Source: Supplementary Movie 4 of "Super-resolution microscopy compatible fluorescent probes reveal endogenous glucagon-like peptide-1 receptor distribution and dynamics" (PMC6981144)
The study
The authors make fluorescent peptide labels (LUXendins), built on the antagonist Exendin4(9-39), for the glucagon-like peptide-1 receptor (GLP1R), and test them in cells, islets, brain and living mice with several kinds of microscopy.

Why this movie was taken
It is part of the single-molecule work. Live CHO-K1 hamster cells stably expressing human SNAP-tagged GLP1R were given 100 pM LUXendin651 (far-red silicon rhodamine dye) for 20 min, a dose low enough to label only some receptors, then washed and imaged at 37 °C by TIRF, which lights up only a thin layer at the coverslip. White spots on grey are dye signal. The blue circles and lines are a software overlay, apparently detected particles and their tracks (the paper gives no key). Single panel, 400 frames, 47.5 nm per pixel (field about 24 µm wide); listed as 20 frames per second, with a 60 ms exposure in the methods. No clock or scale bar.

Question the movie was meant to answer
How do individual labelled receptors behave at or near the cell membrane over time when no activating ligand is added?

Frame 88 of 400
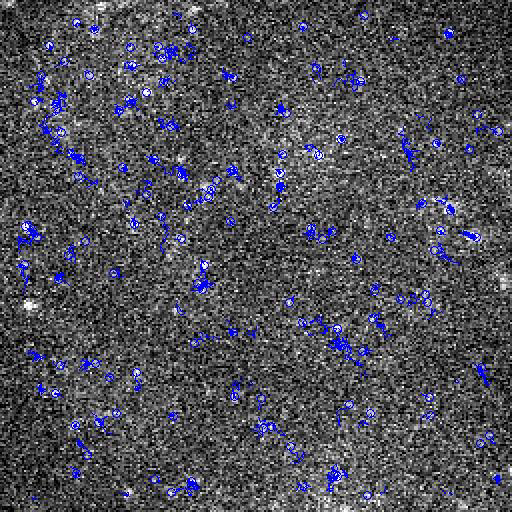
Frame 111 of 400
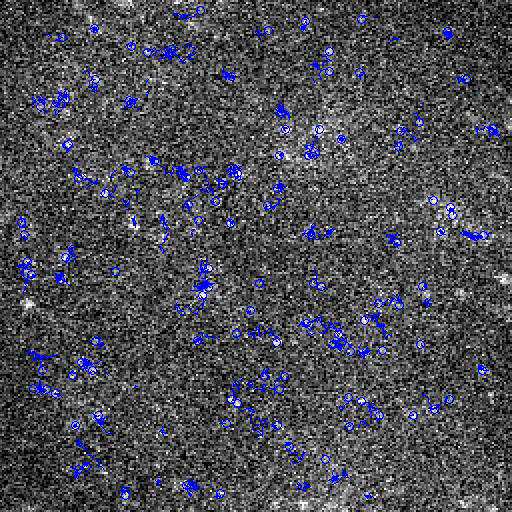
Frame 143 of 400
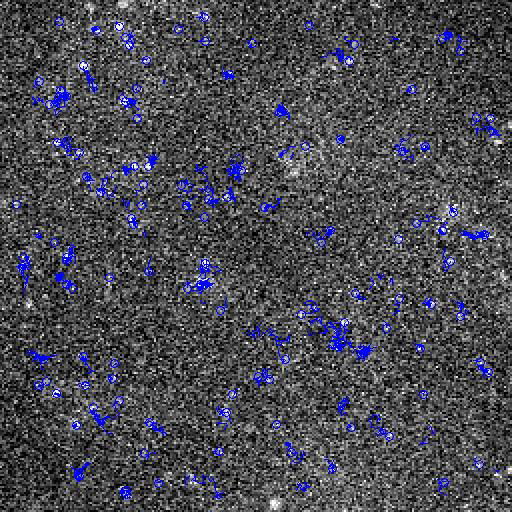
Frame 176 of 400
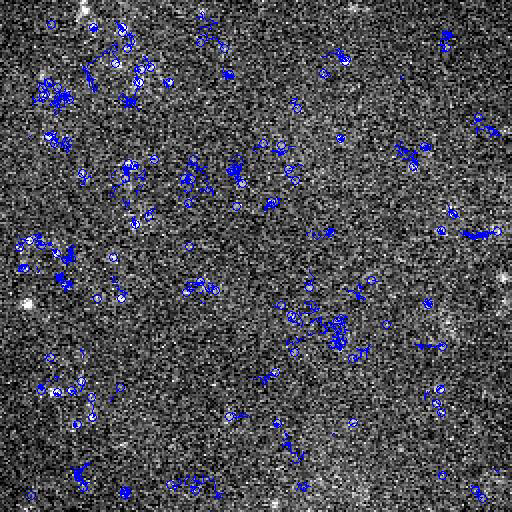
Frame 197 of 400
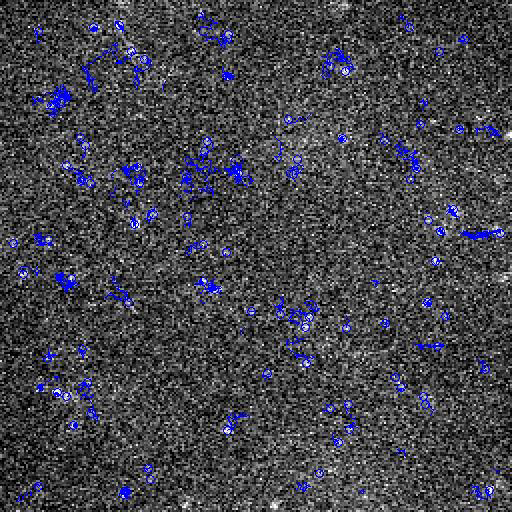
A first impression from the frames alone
A receptor leaves a confining strip and runs about 2 µm in under a second, further than this movie's ordinary diffusion predicts. Seen: a receptor that had filled a narrow strip leaves it after about frame 151. It is about 1.4 µm away by 157 and 2 µm away by 165 on a fairly direct path, then lingers. Inference: at the roughly 0.1 µm²/s estimated for the most mobile receptors, the expected rms displacement over 14 frames (0.7-0.84 s) is only about 0.55 µm, so 2 µm would be rare even among many tracks. A fast state on release, flow along a membrane or cortical track, a brief pull, or a labelled object just under the membrane could explain it. Choosing the most striking track, or a swap with a neighbour, remains possible.

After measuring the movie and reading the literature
A receptor's sprint may be ordinary random wandering
One labelled GLP-1 receptor really travels about 1.65 µm in about 0.7-0.84 s after leaving a narrow strip, but whether that beats random diffusion depends on how strictly spots are linked into tracks, so this single run, chosen for being striking, does not show special movement.

The question was whether a receptor that leaves a narrow strip near frame 151 runs further than ordinary diffusion allows. The tests that would settle the cause, perturbing actin or microtubules and analysing every release in many cells, cannot be run here. The statistical test that can be run gives a divided answer.

What is seen is one run in one recording. Movie 3 proved to be the same recording as Movie 4 without the overlay (4 of 4 frames tested). In those clean pixels one bright, isolated spot moves up and right and is found in 15 of 15 frames from 151 to 165, the last only faintly. Four of five link radii keep it in one track, no other detected spot comes within 7.8 pixels before the last frame, its brightness does not change, and the field drifts by only 0.1 pixel. So it is unlikely to be a swap. It is shorter than reported: 1.02 µm by frame 157 and 1.65 µm by frame 165, about 2 µm per second.

It ranks first of 250 track pieces at 3 px linking and second of 242 at 4 px. Simulated diffusing receptors, given the measured mobilities, spot count and missed detections and then linked in the same way, reach 1.65 µm in 9 to 12 of 14 movies at 4 px linking but in only 0 to 1 of 14 at 3 px. Simpler simulations were kinder to chance. The run is also narrower than 96-99% of equally long random runs, and this receptor's own mobility outside the run makes it a 1.6% event, before allowing for the choice among many tracks.

On the other side, selecting diffusing tracks for long displacement produces similar turning angles, the run is only 9th of 55 mobile tracks once scaled by each track's own mobility, and the receptor later returns most of the way, unlike sustained transport.

Chance in a selected track remains the leading reading, at about 60%. Mobility that switches within a track is the main rival, and at least three other clean tracks hint at it. Directed motion is not excluded, because the test finds an injected pull only two times in three. No mechanism has been tested.

The paper already reports a super-diffusive class, 1.9% for this probe, and an earlier study reported 6% for unstimulated GLP-1R in the same cell line. Alternation between confined and free motion is known for another receptor. Little is left as new: one selected example.

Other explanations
1. Mobility switching, release into a faster state or a less obstructed patch (about 28%). For: excess of long runs at 3 px; at least 3 other tracks move about 0.9 µm, far beyond their own mobility elsewhere (score 24-77), with 80-93% of frames detected and no detected spot within 7 px. Against: D inside the run (0.39 µm²/s) comes from a window chosen for being long; no state model was fitted; one run cannot separate this from chance.

2. Active or directed motion: cytoskeletal pull, membrane flow or a vesicle under the membrane (about 10%). For: straight, narrow, about 2 µm/s. Against: constant brightness within the range of neighbouring spots, the field does not move with it, and it returns. The test is weak: an injected 2 µm/s drift scored z >= 6 in only 67% of trials. Not excluded.

3. Track swap or software join (about 2%). For: break at 2 px. Against: overlay-free re-track, one isolated spot of constant brightness.

4. Stage drift or display artefact (under 1%): excluded by a check.

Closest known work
Nearest: PMC6716783 (opened, passages): SNAP-GLP-1R in CHO-K1, TIRF, u-track; with vehicle 14% immobile, 32% confined, 48% Brownian, 6% 'directional motion (superdiffusion)'. Same receptor, cell type and unstimulated state; differs in label, and uses whole-track classes in the passages read. Left as new: only that one GLP1R track changes from a narrow confined patch to a long run within itself, as a single selected example.

PMC6981144 (opened, source): same recording; whole-track super-diffusion 1.9-3.1%.

PMC6086833 (opened, passages): nicotinic acetylcholine receptor tracks alternate between free and confined portions, with a super-diffusive minority; other receptor, confinement about 36 nm rather than a strip.

PMC11090110 (opened, passages): muscarinic M1 receptor, three states of about 0.01, 0.04 and 0.14 µm²/s; similar fast D, other receptor.

PMC13571939 (not opened, search abstract only): CCR5 trajectories sorted into motion classes including directed.

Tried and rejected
- Swap or software join: rejected by overlay-free re-tracking at five link radii and two thresholds and neighbour distances.
- Drift: rejected.
- 'Simulation shows the run is ordinary' as a firm statement: withdrawn. It holds at 4 px but not at 3 px once simulated spots are linked as the data are. Mobilities in that simulation all came from 4 px tracks, and only 14 movies were run per setting.
- Random-direction null: set aside as too strict (motion blur), though at 3 px it goes against chance (3%).
- First simulation partly circular, since each D included the run; repeated with the largest excursion left out.
- Tracks with extreme scores, now examined: two of the top six had only 67% of frames detected, including the top score of 139 and another of 15, so linking error is possible there; at least three others look clean.
- Could not be run: actin or microtubule perturbation, fixed cells, every release across many cells. Not run: a fitted state model.
- The 60 ms rows of a check use the same D in µm²/s and inflate the per-frame motion; only 50 ms rows were considered.

